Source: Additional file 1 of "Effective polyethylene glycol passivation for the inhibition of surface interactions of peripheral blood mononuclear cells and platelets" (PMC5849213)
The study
The authors graft a polyethylene glycol (PEG) layer onto glass cover slips, intended to limit unspecific cell-surface contact, and test it by filming PBMC freshly isolated from donor blood on coated and control surfaces.

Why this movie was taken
It is a control without PEG. The glass was cleaned with piranha solution, which leaves hydroxyl groups on the surface. PBMC, with some residual platelets, came from EDTA-treated blood by density gradient centrifugation and were added to a chamber in serum-free RPMI medium at 37°C and 5% CO2. Single panel, bright field, 63× oil objective, no stain or fluorescent marker. Filming started within 3 min of adding the cells, originally at 1 frame per second; this is a cropped section. The printed clock runs from 0h6m4s to 1h20m44s, about 12 s per distinct frame. Scale bar 10 µm.

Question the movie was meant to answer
How do PBMC and platelets behave on bare, cleaned glass over time, in shape, position and condition?

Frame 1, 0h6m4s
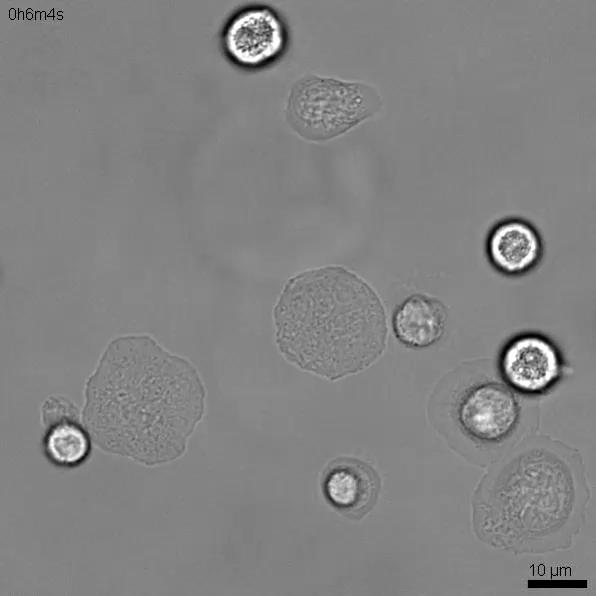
The sample is human blood mononuclear cells, mainly lymphocytes and monocytes with a few platelets, settling from suspension onto bare hydroxylated glass. In blood these cells stay rounded and adhere only when receptors such as integrins engage a suitable surface. Clean, charged glass is known to bind cells and proteins non-specifically, and in serum-free medium few soluble proteins are available to cover it first. Adhesion can then drive actin-based spreading, as if the cell were trying to engulf a surface too large to take in. The movie asks how far this contact alone changes the cells, and whether they stay healthy.

At six minutes, the response is well under way but uneven. Four cells remain nearly spherical and strongly refractile: three of about 8–11 µm, and a smaller one at the left of the group, about 7 µm across, that sits against a small flat patch. Others keep a domed body while pushing out a thin skirt of lamella, the clearest being the cell touching the lowest refractile sphere. Two have flattened into granular discs nearly 20 µm wide with almost no contrast, so they must be very thin. These are probably monocytes, though without markers granulocytes cannot be excluded. The flat patch could be a spread platelet or the round cell's own lamella. One frame cannot show whether the flattest cells are still alive.

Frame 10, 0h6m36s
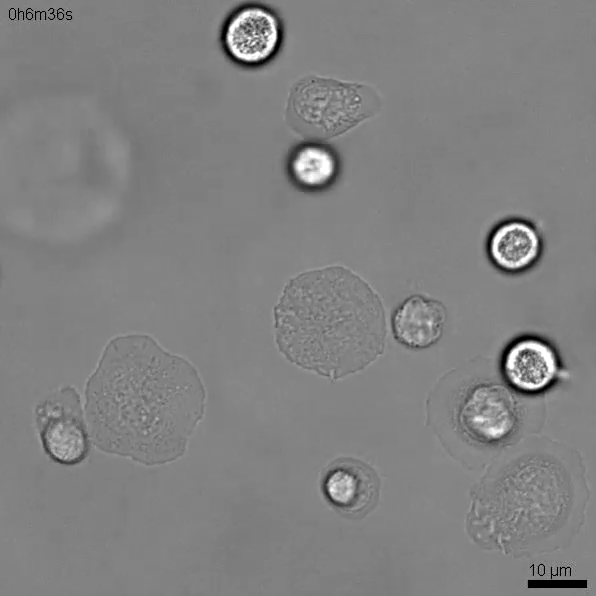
Cells are still settling onto the glass while those already attached carry on spreading. A new cell sinks into focus beside the teardrop-shaped cell within about half a minute, still round and slightly above the focal plane, so firm contact is not yet certain. Another, far out of focus, is descending to the left. Staggered arrival therefore explains part of the unevenness at six minutes.

The leftmost round cell changes fastest: within roughly 16 s it loses its refractile rim and becomes a low, granular oval continuous with the neighbouring flat patch, which also enlarges. That favours the patch being its own lamella rather than a platelet. Actin-driven flattening probably lowers the body, though loss of cytoplasm through a leaky membrane could also reduce refractility.

The lowest spread cell ruffles and advances one margin slightly, suggesting active actin. The two thin discs hold their outlines while their granules shift, which Brownian motion could produce, so their viability remains open.

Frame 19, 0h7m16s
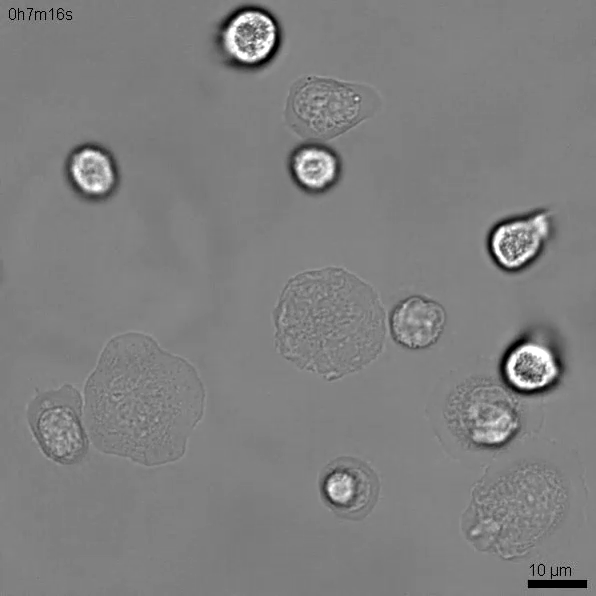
The cells that still look round are not inert: they are remodelling their surfaces before flattening. The refractile cell at the right pushes out a process from one pole, from a tiny nub to several micrometres in about 40 s, and its body is drawn into a teardrop. The lowest sphere loses its thin side projection as a blurred bulge appears on another side, and the topmost sphere starts a similar bulge. The blur suggests these project above the glass. Such fast, shifting protrusions probably reflect actin polymerisation or pressure-driven blebbing, so these cells are likely alive.

The descending cell reaches the focal plane, still compact and slightly oval. The leftmost cell now surrounds its low central body, probably the nucleus, with a broader lamella, which favours active spreading over leakage. In the domed cell, granular cytoplasm moves out into the skirt, while the lowest cell's outer lamella fades, through thinning or a slight focus change. The two discs keep their outlines, as if spreading has finished.

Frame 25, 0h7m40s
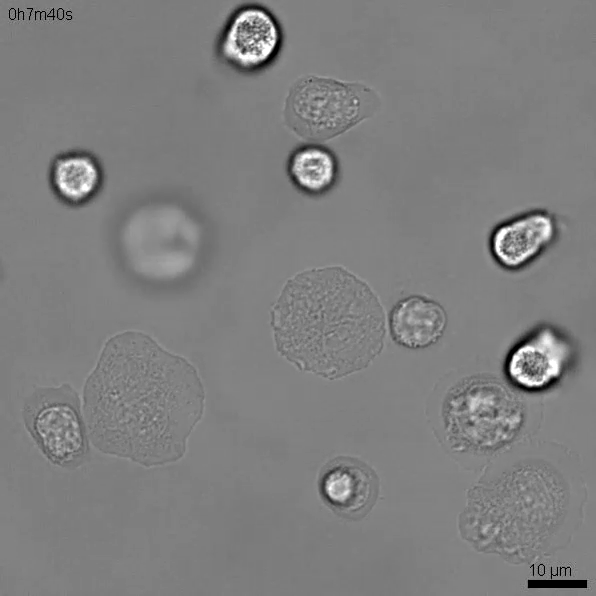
Contact with the glass does not hold every cell at once. The recently landed cell slides almost 3 µm sideways in 24 s, mostly early on, and rounds up from an oval. It is therefore still loosely held, probably tumbling in residual flow, whereas the round cell beside the teardrop-shaped cell barely moves. Another cell is sinking in nearby; its blurred disc narrows because it is nearing focus, not because the cell is shrinking.

The domed cell shows the largest step: its refractile dome drops into a coarse granular disc inside the skirt, probably as actin-driven spreading lowers the body, although leakage cannot be excluded. The lowest cell's folds flatten too, while its granular side keeps advancing over the glass. Its outer lamella is still just traceable, and it dims in step with the margin of the broad disc and the tail of the teardrop-shaped cell, so a slow focus drift explains the fading better than retraction.

The right-hand cell's process widens until the whole body is elongated, suggesting that cytoplasm flows into it. The lowest sphere's bulge enlarges and the topmost sphere's becomes clearer, so over these seconds the protrusions persist rather than flicker.

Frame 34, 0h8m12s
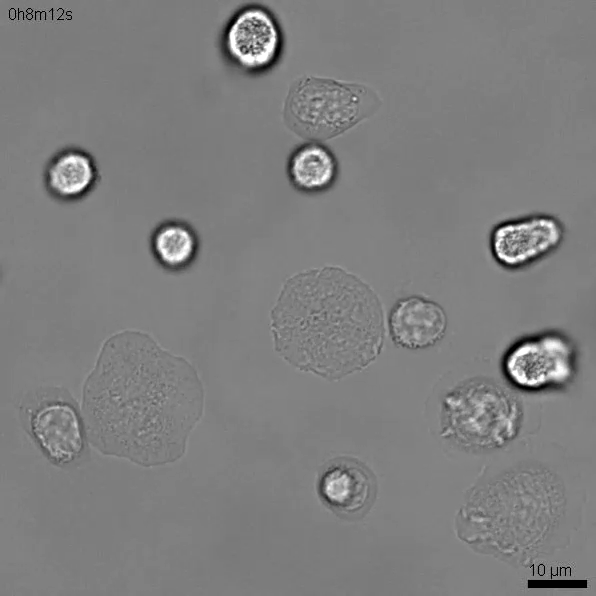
The glass recruits another cell while cells already in contact diverge. The sinking cell reaches focus within about 24 s and then stays put, round and only about 7 µm across, which fits a lymphocyte that has landed but not yet spread. Its loosely held neighbour slides less than 1 µm more, nearly all in the first 16 s, so its attachment is probably firming up.

Protrusion is reversible: the topmost sphere withdraws its bulge and rounds up, correcting my earlier view that these bulges persist, and favouring a bleb or transient actin-driven bulge. The lowest sphere's bulge instead swings round and swells until the cell is two-lobed, and the right-hand cell lengthens into a blunt cylinder.

Coarse folds gather at the disc margin of the formerly domed cell, probably as membrane ruffles, which argues against simple leakage. The leftmost cell's lamella grows fainter around a sharply outlined nucleus; thinning is likely, but loss of cytoplasm remains possible. The two broad discs still do not expand.

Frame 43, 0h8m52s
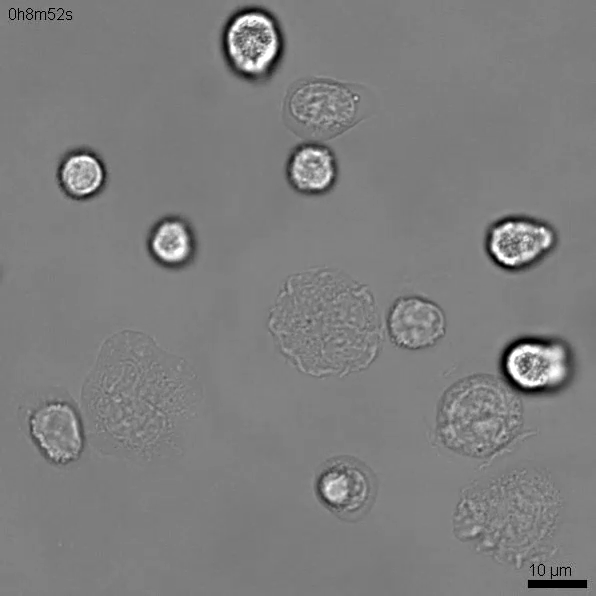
Attached cells keep reorganising on the glass while some round ones still move over it. The formerly domed cell smooths its coarse folds into a rounded granular disc, with curved strands outside it that are probably folds at the edge of its thin skirt. The lowest spread cell continues to push its granular side outward.

The broad disc's smooth margin becomes hard to see at 8m52s, but this is not damage. Its contrast, that of the lowest cell's outer lamella and that of the tail of the teardrop-shaped cell have all been sinking since six minutes, which points to a focal plane drifting up from the glass. The same drift sharpens structures higher in the cells, including the nucleus of the teardrop-shaped cell.

The leftmost cell is different: its nucleus now fills most of the low body with a crisp outline, and small dark granules line it, so its cytoplasm is thin or being lost.

The refractile cells remain active: the topmost bulges at its lower pole, and the right-hand cylinder shortens into a pear. One newly landed cell slides back nearly 2 µm, so its attachment was not yet firm.

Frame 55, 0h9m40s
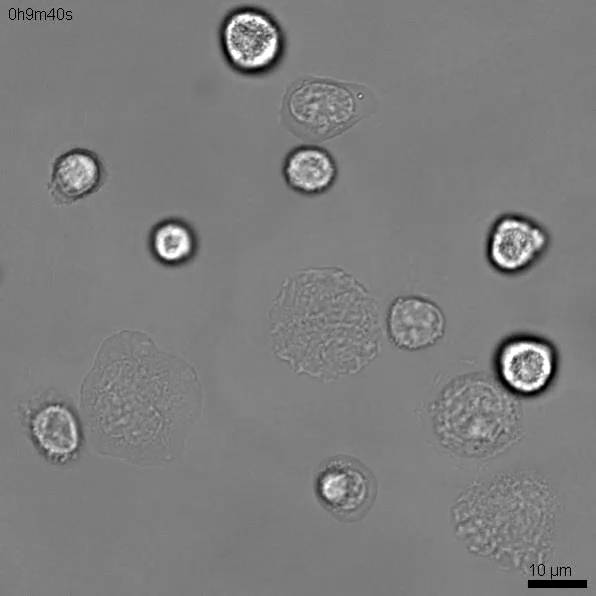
Contact with the glass now makes one of the newly landed cells spread, while the more refractile cells retract their protrusions. The newcomer farthest to the left pushes out a ragged fringe on its lower side from about 9m16s, and its body loses refractility. This is probably an actin-driven lamella; its neighbour stays round.

The lowest sphere draws in its large bulge over roughly 40 s and becomes round, the topmost sphere rounds up too, and the pear-shaped cell shortens to a body with a small nub. Cortical actomyosin contraction probably pulls these protrusions back, so weak adhesion has not yet committed these cells to spreading.

The leftmost cell reverses course: its nucleus-filled body, which had widened until about 8m52s, now shrinks by about 14% in area and gains a brighter rim, while dark granules collect along its edge. Contraction or early nuclear condensation could both do this. The lowest spread cell's coarse lobe flattens into fine granularity as that margin advances, by now roughly 3 µm beyond its place at six minutes. The broad disc's margin can be traced again, as a focus change would allow.

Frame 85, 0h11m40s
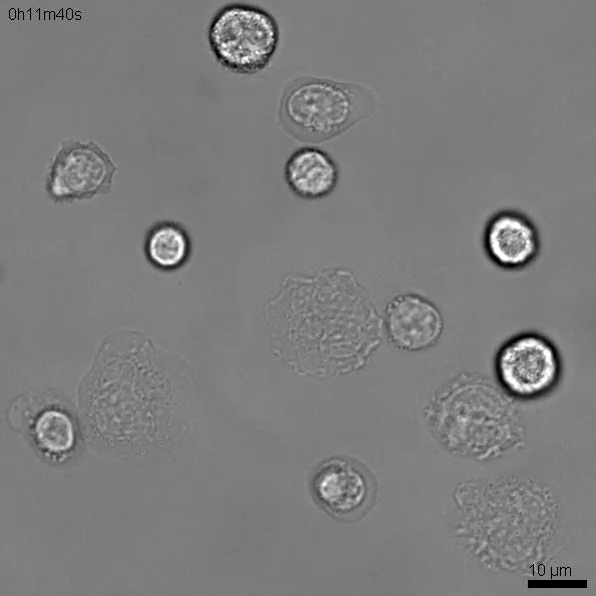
Two more cells are giving way to the glass, and one that flattened earlier now looks as if it is dying. The newcomer farthest to the left has a lamella by 10m4s, extends it into a ragged polygon and loses most of its refractility, so landing to spreading took only a few minutes. The topmost sphere widens slightly, its refractile rim dims and a slight fringe appears below; its earlier bulging probably preceded adhesion. The right-hand cell instead absorbs its nub and becomes round, presumably through cortical tension.

The leftmost cell's nucleus condenses to about 34 µm², over a third less than at 8m52s, its rim brightens, and dark granules ring it. From 11m0s a thin, smooth-edged pocket of membrane swells out beyond the old lamella. Pyknosis with ballooning is a known form of necrosis in serum-starved cells of another type (PMC3660451), so death is the likeliest reading, though no dye reports it here.

The central disc repeatedly forms, shifts and loses scalloped ruffles along its margin, especially facing its small neighbour, which speaks for live actin turnover. The lowest spread cell's advancing side has gained about 4 µm since six minutes and is slowing. The broad and central discs' margins dim together at 11m40s, a focus change.

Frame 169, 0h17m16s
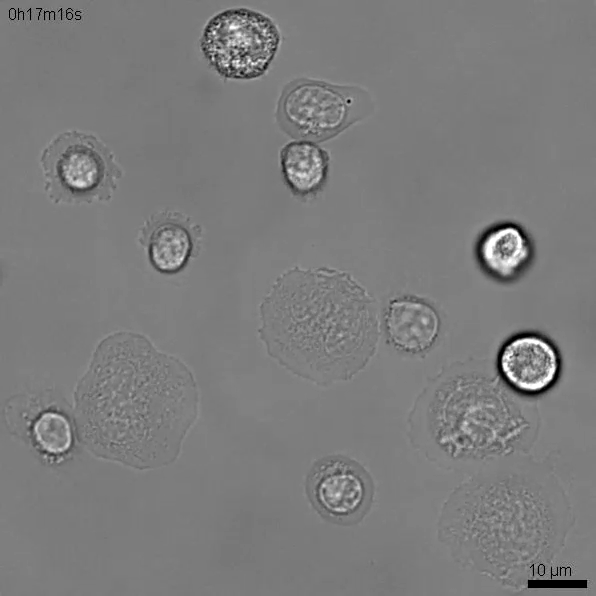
The glass keeps converting round cells into flat ones. The topmost cell loses its refractile rim over the first two minutes and widens from about 11 to 13 µm, exposing densely granular contents, so it is probably a monocyte or granulocyte. The small newcomer dims first, then shows a scalloped fringe from about 14m20s, as adhesion lowers its body before actin drives a lamella outward. Its earlier-spreading neighbour rounds out its lamella around a central body. The solitary cell between the broad disc and the lowest spread cell loses its refractile cap by 13m0s, revealing a round nucleus with granules gathered on one side.

The formerly domed cell and the lowest spread cell keep thin lamellae about 21–22 µm across, still creeping outward by less than 1 µm on a side. In the former, coarse folds return and rounded dark spots lie between them at 14m4s to 16m12s; these could be gaps between ruffles or early fluid-filled vesicles. The leftmost cell, by contrast, is now motionless: its condensed nucleus and granules hold the same pattern for minutes while the other flat cells keep changing, which strengthens the reading of death.

The round cell beside the teardrop-shaped cell stretches, then shortens against it. The right-hand cell grows another protrusion but stays refractile, and the lowest sphere stays round, so susceptibility to the glass still differs between cells.

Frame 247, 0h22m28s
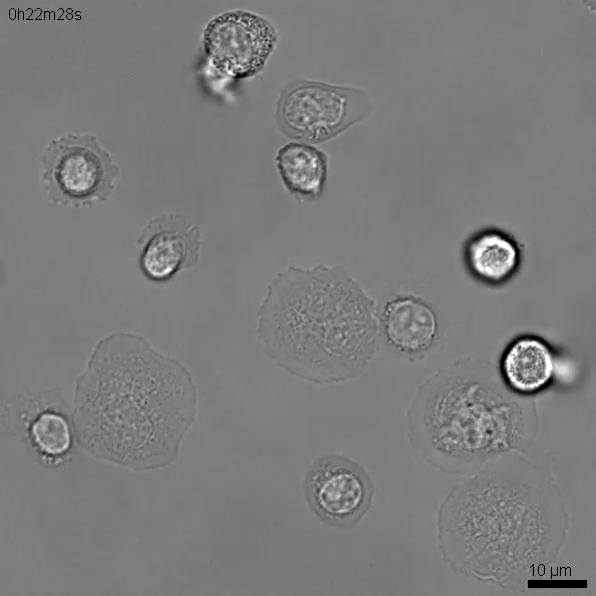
Attachment does not stop these cells from remodelling their surfaces. The topmost granular cell stops spreading, narrowing by roughly 1 µm, and from about 19m a refractile patch forms over its body, shifts to the lower margin and by 22m28s projects as a blurred bulge above the glass. My link between its bulging and the time before adhesion was therefore too narrow. The lowest sphere also bulges again, faintly at 20m44s and clearly by 22m28s as its body narrows, suggesting cytoplasm is pushed outward by cortical contraction. The right-hand cell withdraws its protrusion and drifts about 2 µm, so it is still weakly held.

The formerly domed cell raises tall folds at opposite margins near 19m56s, then gathers coarse, dark-spotted material centrally while keeping its lamella. Dorsal ruffles folding inward, perhaps with macropinocytosis, could explain this. The small newcomer broadens its lamella on one side while its body shifts the other way, indicating polarised spreading. The broad disc and the leftmost cell change little.

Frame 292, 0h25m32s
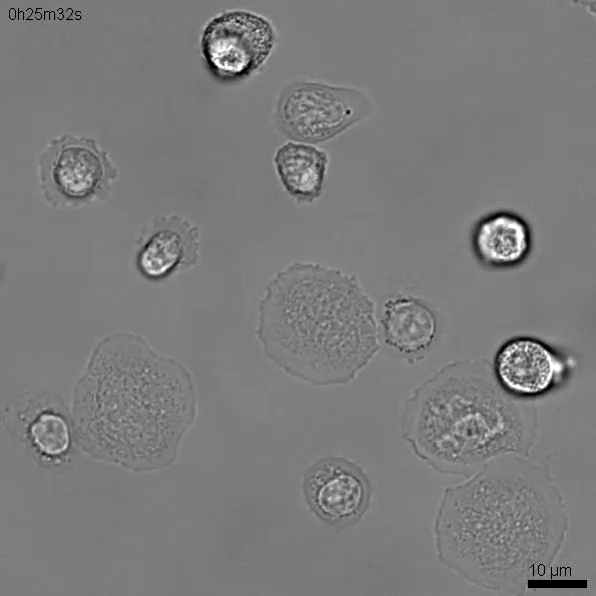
The flattened cells keep their actin machinery running, while the rounder ones pull their bulges back in. The formerly domed cell raises sharp ridges near opposite ends of its granular body at 23m0s. These shift and link across its lower side by 24m28s, then gather over the centre as its lamella sharpens and advances about 1 µm on one side. This fits dorsal ruffles sweeping inward; macropinocytosis remains unproven, but repeated cycles argue further for a live cell.

The topmost cell reabsorbs its bulge by about 23m56s, then forms a refractile dome within its outline, so cytoplasm is probably redistributed under cortical tension. The lowest sphere keeps its bulge until 25m0s, then narrows it to a small tip while its body widens by over 1 µm and its dark rim thins. Returning cytoplasm and early flattening could both contribute.

The right-hand cell stays refractile and drifts about 3 µm, so bare glass still has not firmly captured it.

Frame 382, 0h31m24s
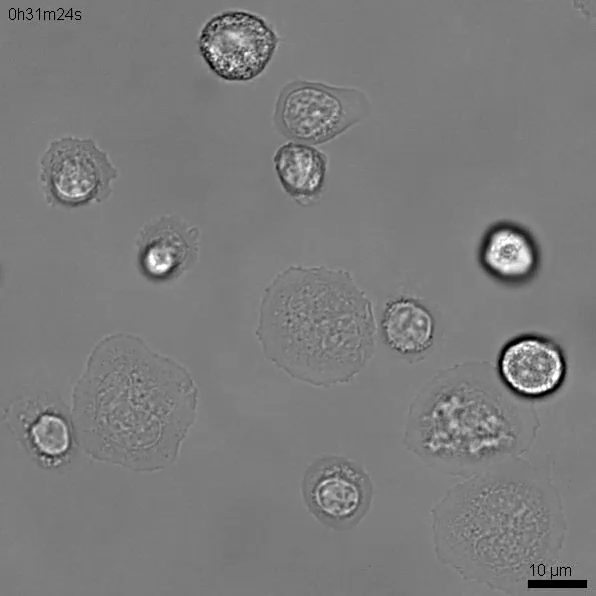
The lowest sphere is now taking up its bulge and settling closer to the glass. Its tip shrinks to a small tuft by 27m24s and is gone by 28m28s, while its body widens by over 1 µm. It stays strongly refractile without a visible lamella, so returning cytoplasm explains this better than true spreading. The topmost cell likewise evens out its dome by about 28m and broadens slightly, probably as cortical tension relaxes.

The formerly domed cell still works its upper surface, throwing sharp ridges at one end at 28m28s and then gathering coarse folds over its body around a round, dark spot near 29m20s. At about 29m20s several flat cells' margins fade at once, so the focal plane has risen, and this brings smooth, curved outlines into view inside both the broad and the central disc. They enclose rounded lobes at the thickest part of each cell, so they are probably the borders of flattened, indented or lobed nuclei, which would suit monocytes or granulocytes.

The small newcomer rounds up one end into a refractile mass from about 29m20s while its lamella stays put. The cell below the teardrop-shaped one extends a small pale lobe, perhaps an early lamella. The right-hand cell keeps changing shape and shifting to and fro, so it remains weakly held.

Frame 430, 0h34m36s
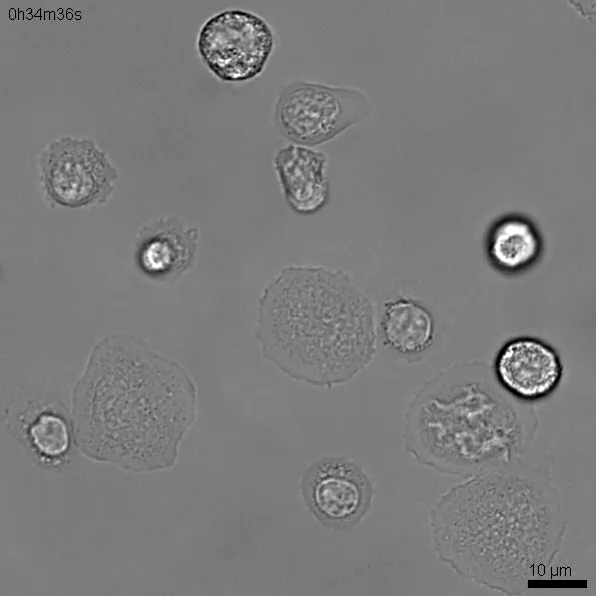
The cell below the teardrop-shaped one now drives cytoplasm into its new lobe. The lobe stays pale until about 33m, then thickens, fills with granular material and lengthens the cell to about 12 µm by 34m36s. It has therefore become part of the body, so my suggestion of an early lamella fits less well than a pressure- or actin-driven protrusion into which the contents flow.

The lowest sphere pushes out a small nub from 32m28s and takes it back by 34m4s, so its settling has not ended its bulging. The right-hand cell keeps changing shape, then rounds up and shifts by 1–2 µm, still poorly anchored.

In the formerly domed cell, ridges loop along one side at 31m56s, break up, then reform as a sharp network, consistent with repeated actin-driven ruffling. The broad and central discs keep their outlines; the nuclear borders inside them become harder to see as the focus moves back toward their thin margins, so this is no sign that surface activity has stopped. The small newcomer draws nearly all of its body into a bright, rounded dome.

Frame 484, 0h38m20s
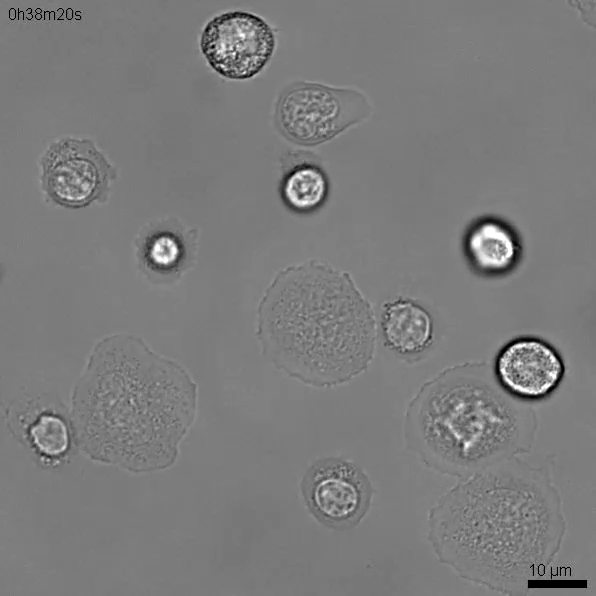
Filling a protrusion was the first half of a short step: the cell below the teardrop-shaped one now moves its whole body into the lobe. Within about 40 s its contents pass forward, the 12 µm elongated cell becomes a refractile sphere of about 8 µm by 35m16s, and its centre lies about 3 µm farther from the teardrop-shaped cell. A pale, thin fringe stays behind where the rear had been, so part of the cell still holds the glass there. Such fast rounding probably reflects actomyosin contraction that pulls the rear of the body off its contacts.

The small newcomer's body is likewise a compact, refractile dome and shifts about 1 µm toward its lamella, which keeps its hold on the glass. The right-hand cell drifts about 3 µm, mostly after 37m, still changing shape and weakly held.

The formerly domed cell repeatedly rearranges its ridges, which end as coarse central clumps inside an intact lamella. The lobed nuclear outline shows again in the central disc around 35m56s, at the same place as before. The lowest sphere and the broad disc barely change.

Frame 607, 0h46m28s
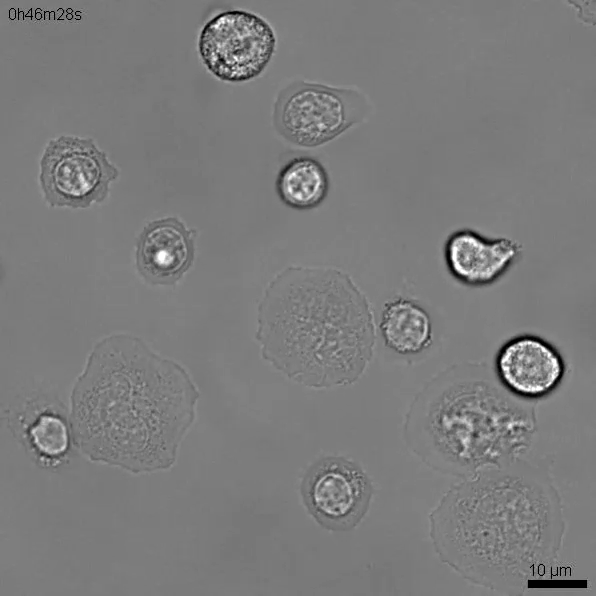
The small newcomer now gives up its compact dome and flattens into the lamella it had kept on the glass. The dome loses refractility mainly between about 39m40s and 42m20s, then lowers until a rounded nuclear outline and one refractile spot show through. Its outer edge hardly advances, so the body is probably settling onto existing contacts rather than making new lamella. Its earlier rounding was therefore only temporary.

The right-hand cell, round until 41m, becomes a teardrop by 42m20s. Its ragged tip stays within about 1 µm while the body reshapes and ends about 3 µm away, suggesting a focal anchor or uropod-like tether. Calling it simply weakly held now looks incomplete.

The cell below the teardrop-shaped one shifts about 1 µm back toward its pale fringe, which dwindles, probably because it is reabsorbed. Ridges in the formerly domed cell subside, branch, then gather on its lower side. In the solitary cell between the broad disc and the lowest spread cell, the cluster of granules swings around the nucleus between about 38m and 42m, so its interior is actively moved. The small cell beside the central disc, in contrast, has become almost still inside.

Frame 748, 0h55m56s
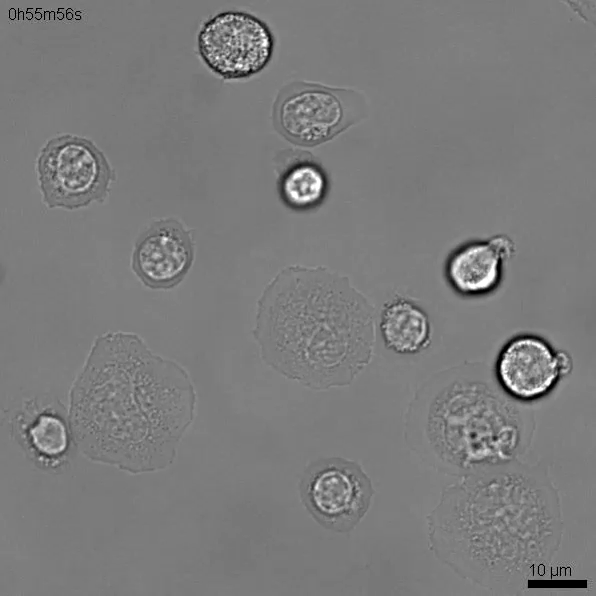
Two round cells now polarise without flattening, so hold on the glass and spreading look like separate steps. The right-hand cell stretches into a tailed teardrop by 48-51m, then shortens to a compact body with only a tuft by 54m20s. The ragged tip swells into a ruffled knob by 55m56s, having moved only about 2 µm while the body swings round it, which strengthens the tether or uropod-like reading. The cell below the teardrop-shaped one regrows a pale lobe on the side facing that cell, where its body once lay, from about 51m as its body narrows and turns more refractile, suggesting a persistent thin front with cortical contraction behind it.

The lowest sphere pushes out a nub between 54m20s and 55m56s, probably a bleb. The small newcomer loses its refractile spot, mostly after 51m, completing its flattening around a round nucleus.

In the formerly domed cell, ridges reorganise into loops around dark spots. These could be closing macropinocytic cups, but uptake is not shown. The two discs keep their extent around their faint, lobed nuclei, and the central disc briefly raises a small ruffle facing its neighbour near 53m.

